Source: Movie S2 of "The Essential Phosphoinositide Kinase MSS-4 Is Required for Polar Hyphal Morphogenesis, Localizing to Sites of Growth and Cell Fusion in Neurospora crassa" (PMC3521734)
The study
The authors combine mutant phenotyping, enzyme assays on recombinant protein and live fluorescence imaging to ask what MSS-4 does in fungal growth and where it is found in the cell.

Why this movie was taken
It is part of the localisation experiments, and looks at intercellular communication between germlings, a process not known in tip-growing plant cells. The N. crassa cells express MSS-4 tagged with GFP, so green shows where the tagged kinase is. The movie caption does not say which length of MSS-4 was used. Left panel: GFP channel. Right panel: the same field in transmitted light (called phase contrast in the movie caption, bright field in the related figure). One frame every 45 s, 43 frames, about 31.5 min by the printed clock (hours:minutes:seconds). Scale bar 5 µm.

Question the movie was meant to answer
Where is GFP-MSS-4 in two neighbouring communicating cells, and does its distribution change over time as the cells' shapes or positions change?

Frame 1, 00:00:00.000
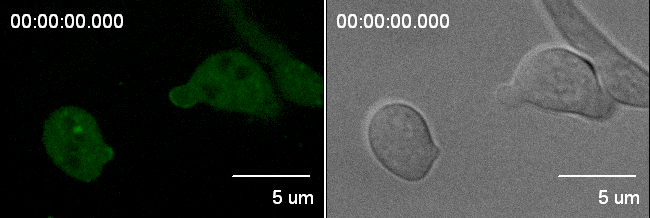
Two *Neurospora* germlings have each begun a short protrusion on the side nearer the other, so the pair appears polarised for contact while their tips are still about 4.7 µm apart. In *N. crassa*, germlings are known to find each other with conidial anastomosis tubes, thin outgrowths that home toward a partner by an unidentified diffusible signal and then fuse. In other work, the MAP kinase MAK-2 and the SO protein alternate at the two tips about every 4 minutes, as if the cells take turns sending and receiving (PMC13075794, PMC4238974). MSS-4 is predicted to phosphorylate PI4P into PI(4,5)P2, a membrane lipid that in other cells helps organise exocytosis, endocytosis and actin. The movie asks whether the kinase sits at these communicating tips and whether it moves as they grow.

GFP-MSS-4 is now mostly cytoplasmic, excluded from rounded compartments that are probably nuclei or vacuoles. It also lines the edge of the partner's larger knob and, about as strongly, the apex of the ovoid cell's small bump, suggesting recruitment to the membrane at both growth sites. The ovoid cell holds a bright internal spot of unknown identity. A hypha-like cell abuts the partner's far side, but an unlabelled line separates the two cytoplasms, so no open connection is visible in this plane.

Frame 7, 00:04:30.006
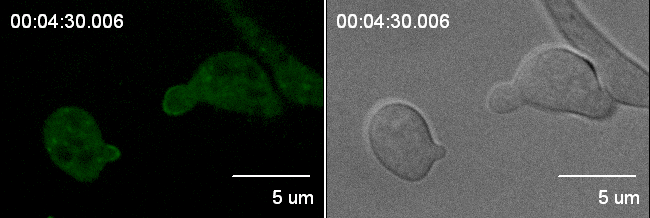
Both germlings are extending their protrusions toward each other, narrowing the gap from 4.7 to about 3.7 µm while the cell bodies stay put. The partner's knob has advanced about 0.7 µm and the ovoid cell's bump about 0.4 µm, slow growth that fits two small outgrowths homing on a partner. The bump is now a short peg, and the knob swells while bulging toward it.

GFP-MSS-4 stays on the membrane at both growth sites. In the knob it shifts from a fairly even rim to a crescent on the side facing the ovoid cell, clear by about 1.5 min and, despite frame-to-frame variation, still there now. The knob then bulges toward that side, so the kinase probably marks where PI(4,5)P2 is made to support local exocytosis, though the lipid is not imaged. The peg's cap brightens in the same frames as the knob's, at 1:30–2:15, so both tips are labelled at once, with no clear MAK-2/SO-like alternation.

The ovoid cell's bright spot is gone, and smaller puncta come and go in both cells. They may be mobile organelles passing through focus.

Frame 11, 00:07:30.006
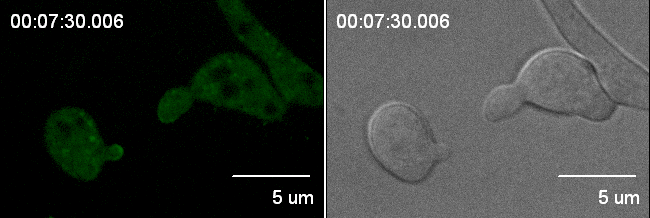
The two germlings keep homing on each other, and the gap narrows from about 3.7 to 2.9 µm. The partner's knob does more of the closing, advancing nearly 0.6 µm: its round tip elongates obliquely toward the ovoid cell's peg, as expected if the growth site is steered by a signal from the partner. The peg lengthens only about 0.2 µm and rounds into a small head.

GFP-MSS-4 follows that growth axis. In the knob, the broad crescent contracts to the edge facing the peg, then weakens until the knob is mostly cytoplasmic by 7:30. The knob's advance slows over the same minutes, from about 0.24 to 0.1 µm/min, as expected if membrane-bound kinase promotes membrane addition, although slower growth could equally release it. The peg's apical cap is bright from about 5:15 to 6:45 and still visible now. The kinase probably exchanges between cytoplasm and membrane. The imbalance between tips could hint at unequal activity, but one fading is not an oscillation, and a focal shift from 6:45 could contribute.

Unlabelled compartments change position in the partner's body, suggesting moving nuclei or vacuoles, or a changed optical plane.

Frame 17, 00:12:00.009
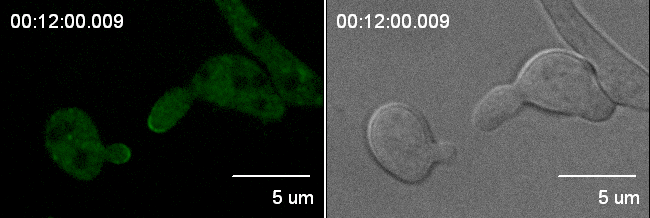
Both germlings are now growing at focused tips, and the gap narrows from about 2.9 to 1.7 µm. The partner's tip supplies most of this, advancing nearly 0.9 µm as its round knob becomes an elongated tube aimed at the peg, while the peg gains roughly 0.5 µm. The cell bodies stay in place, so outgrowth rather than drift closes the distance.

GFP-MSS-4 returns to the partner's tip membrane, so the earlier fade was temporary, and the tip speeds up again to about 0.26 µm/min. Its crescent is clear by 9:00, weaker at 9:45–10:30 without a matching slowdown, then strong again at 11:15 and now, always at the advancing apex and not along the flanks. The peg keeps a cap on its facing side. Both tips are labelled together at 9:00 and again now, arguing against strict MAK-2/SO-like alternation. Repeated recruitment probably keeps PI(4,5)P2 production at the growing apex, supporting vesicle delivery or actin organisation, although slight focus changes could contribute to the intensity swings.

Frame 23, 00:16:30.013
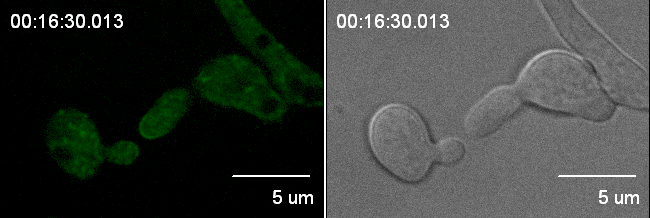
The two germlings are about to meet. The gap narrows from about 1.7 to 0.6 µm, and both now contribute: the partner's tube advances roughly 0.7 µm, while the peg gains about 0.5 µm and swells into a rounder head.

GFP-MSS-4 becomes less concentrated at the tips, and the partner's tip slows with it. The peg's cap brightens into a spot on the side facing the partner at 12:45, spreads into a broad crescent by 14:15, and is largely lost from 15:00. The partner's crescent fades by 14:15, when its tip drops from about 0.26 to 0.08 µm/min; both the thin rim and the advance recover slightly by 16:30. The kinase has probably returned partly to the cytoplasm. Extension therefore continues without a strong cap, but slowly, so recruitment and growth rate seem linked without showing which drives which. The tips are briefly unequal, but this is not a repeated exchange.

Puncta are more noticeable in both cell bodies by 15:45–16:30, perhaps endomembranes carrying the kinase. However, the labelled cross-section of the ovoid cell has shrunk by about a tenth and the partner's neck dims although transmitted light shows it intact, so the optical plane is probably drifting toward the cell surface and may account for much of this.

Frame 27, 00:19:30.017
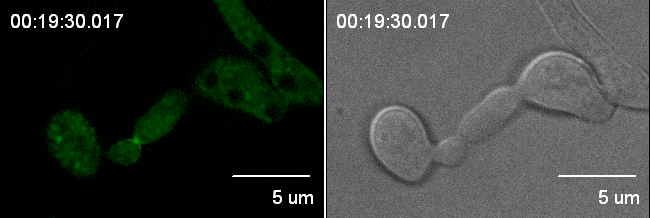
The germlings make contact: the partner's tube advances about another 0.5 µm and meets the side of the peg's head, their outlines adjoining by 18:45–19:30. The peg barely lengthens, so the tube does most of the final closing.

GFP-MSS-4 returns to the tips just as they meet. The partner's thin rim strengthens at 18:00, both facing edges are labelled at 18:45, and by 19:30 a bright focus sits at the contact point. The earlier loss was therefore temporary again. Two apposed membranes would add their signals, but this small focus suggests kinase concentrated at the contact. Local PI(4,5)P2 synthesis there could support adhesion, wall remodelling or preparation for fusion. Contact is not yet fusion: no open pore is visible, and with GFP in both cells, cytoplasmic mixing cannot be read.

Unlabelled compartments, probably nuclei or vacuoles, keep changing position in the cell bodies and in the neighbouring hypha. Transmitted light shows a focal shift at 19:30, which could contribute.

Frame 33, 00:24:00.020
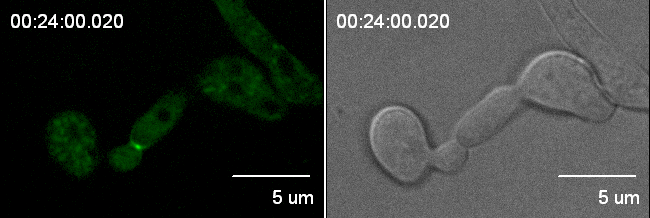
The germlings now hold a stable contact, and their extension slows sharply: the tube and the peg's head stay pressed together, while their interface creeps only about 0.3 µm toward the ovoid cell. The peg's head is displaced the same way as the tube's base stays fixed, so the tube is probably still pushing slightly. This fits known anastomosis, where growth arrests after tips touch and the cells turn to wall remodelling.

GFP-MSS-4 stays at that junction in every frame, so the focus at first contact was not a brief focal effect. It varies in strength, weaker around 21:00, then by 24:00 forms a bright, short band, about 0.6 µm long, across the interface, while the flanks of both outgrowths remain weakly labelled. The kinase is probably retained where the membranes face each other, and local PI(4,5)P2 could support secretion or membrane preparation for fusion. Which cell contributes the signal cannot be resolved, and no pore is visible.

An unlabelled round compartment, probably a nucleus or vacuole, is clear in the partner's tube at 24:00. It may have moved in from the body or into focus. Mobile puncta persist in the cell bodies and the neighbouring hypha, so the cells remain active as growth slows.

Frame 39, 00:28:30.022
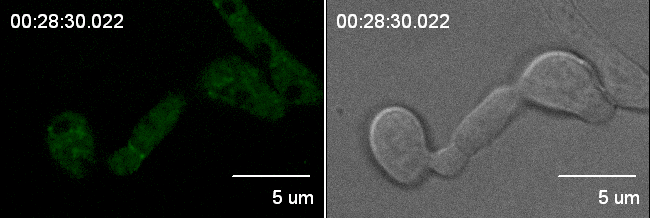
The germlings have probably begun to fuse, after holding their contact for about nine minutes. GFP-MSS-4 stays as a tight band across the interface, brightest at 25:30–27:00. It then breaks into a central spot and a smaller one at the edge by 27:45, about 0.6 µm apart. By 28:30 the middle is nearly empty, leaving two faint foci at the rims about 0.9 µm apart, with cytoplasmic signal running almost unbroken from peg to tube. The boundary between them also softens in transmitted light.

Losing the centre while the rims persist and move apart is what an opening pore would produce, as wall and paired membranes are removed and the kinase stays on membrane at the margin. The kinase could instead have left intact membranes, as it did before contact, or focus may have shifted. Cytoplasmic mixing, the decisive test, cannot be read with GFP in both cells.

The interface creeps another 0.2 µm or so toward the ovoid cell, mostly by 25:30, and then settles, so growth is essentially over when the band breaks. In the ovoid cell, puncta brighten and shift, and an unlabelled compartment, probably a vacuole or nucleus, changes position, so its interior remains mobile, although its shrinking optical section also brings different depths into view.

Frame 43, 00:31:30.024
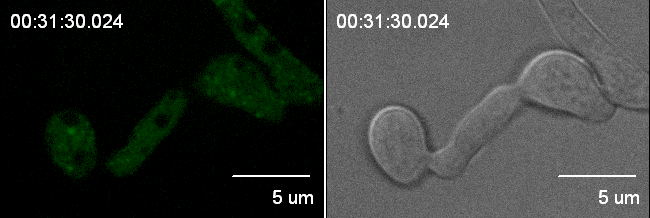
The two germlings come to look like one continuous tube, which strengthens the case for fusion. GFP-MSS-4 does not leave the junction at once: two faint rim foci remain at 29:15, one is clear again at 30:00, and weak traces at both edges persist at 30:45. Their separation grows from about 0.9 to 1.1 µm, and only at 31:30 are they gone, with even cytoplasmic signal running from peg to tube. In transmitted light the notch on the junction's outer side also smooths out by 31:30. This fits a pore widening to nearly the full width of the tube, with the kinase held on membrane at its margin and released when the margin reaches the side wall. With GFP in both cells, however, cytoplasmic mixing remains untested.

An unlabelled compartment, probably a nucleus or vacuole, stays in the partner's half of the tube, shifting back and forth without crossing the former interface, so organelle exchange is not shown. Puncta still come and go in the ovoid cell, the partner's body and the hypha.

Across the movie, GFP-MSS-4 was recruited repeatedly to the facing tips, concentrated at their contact, then retreated to the rims and dispersed as the boundary disappeared.

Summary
Two *Neurospora* germlings grew toward each other, met and probably fused. Each extended a short outgrowth on its facing side, as expected for conidial anastomosis tubes steered by a partner's signal. The gap closed from about 4.7 µm at 0:00 to 2.9 µm at 7:30 and 0.6 µm at 16:30. The partner's knob became an obliquely growing tube and did most of the closing, about 3 µm, while the ovoid cell's peg gained about half as much. GFP-MSS-4, otherwise largely cytoplasmic, repeatedly lined the facing tip membranes, faded and returned. It was weak at 15:00–16:30, then formed a focus at contact (19:30) and a bright band by 24:00, as extension slowed to a creep. The band broke up at 27:45, and faint foci at its rims moved apart and lasted until 30:45. By 31:30 the two outgrowths looked like one tube. The kinase probably supplies PI(4,5)P2 locally for secretion and then for membrane preparation at the contact, but the lipid was not imaged.

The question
The movie answers this clearly for where the protein is, and partly for what drives its changes. GFP-MSS-4 is in the cytoplasm and in mobile puncta, and concentrates on the facing tip membranes before contact (0:00, 9:00, 12:00) and at the interface after it (19:30–27:00). Its distribution does change with cell shape: the knob's rim becomes a crescent where the knob then bulges, the contact gains a band, and the band gives way to separating rim foci as the boundary smooths (27:45–31:30). The match with growth is partial: the partner's tip slowed from about 0.25 to 0.1 µm/min when its cap was weakest (7:30, 14:15–15:00), but not during a brief fade at 10:30. One pair, one optical plane and a drifting focus limit the timing. Fusion itself is inferred, because GFP is in both cells.

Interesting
1. *Tip recruitment waxes and wanes, and the partner's tip slows with it.* GFP-MSS-4 faded and returned at both tips, without MAK-2/SO-like alternation, and the partner's two slowest stretches fell in its two deepest fades. This could reflect pulses of secretion or signalling. Confidence is low to moderate, given two episodes, 45 s sampling and focal shifts. Faster z-stacks with tagged MAK-2 or SO and a PI(4,5)P2 sensor would test it.

2. *The contact band lost its centre before its rims, and the rims moved apart.* Paired foci separated from about 0.6 to 1.1 µm between 27:45 and 30:45, which could be kinase at the margin of a widening pore. In the study's septum movie, paired GFP-MSS-4 foci instead move inward as the septum closes, so the kinase may favour the edges of remodelling membrane in both. Confidence is moderate for the pattern and low to moderate for a rim role. Pairing a GFP-MSS-4 cell with one carrying a cytoplasmic red protein, plus a membrane dye, would time mixing against rim separation.

3. *Puncta became more noticeable in the cell bodies from about 16 min.* Endomembranes might take up or deliver the kinase. Confidence is low, because the ovoid cell's labelled cross-section shrank from about 11 to 6 µm² by 27:45 with little change in its transmitted-light outline, so the optical plane probably drifted toward the surface. Z-stacks, endosome and Golgi markers, FM4-64 and unpaired control germlings would test it.

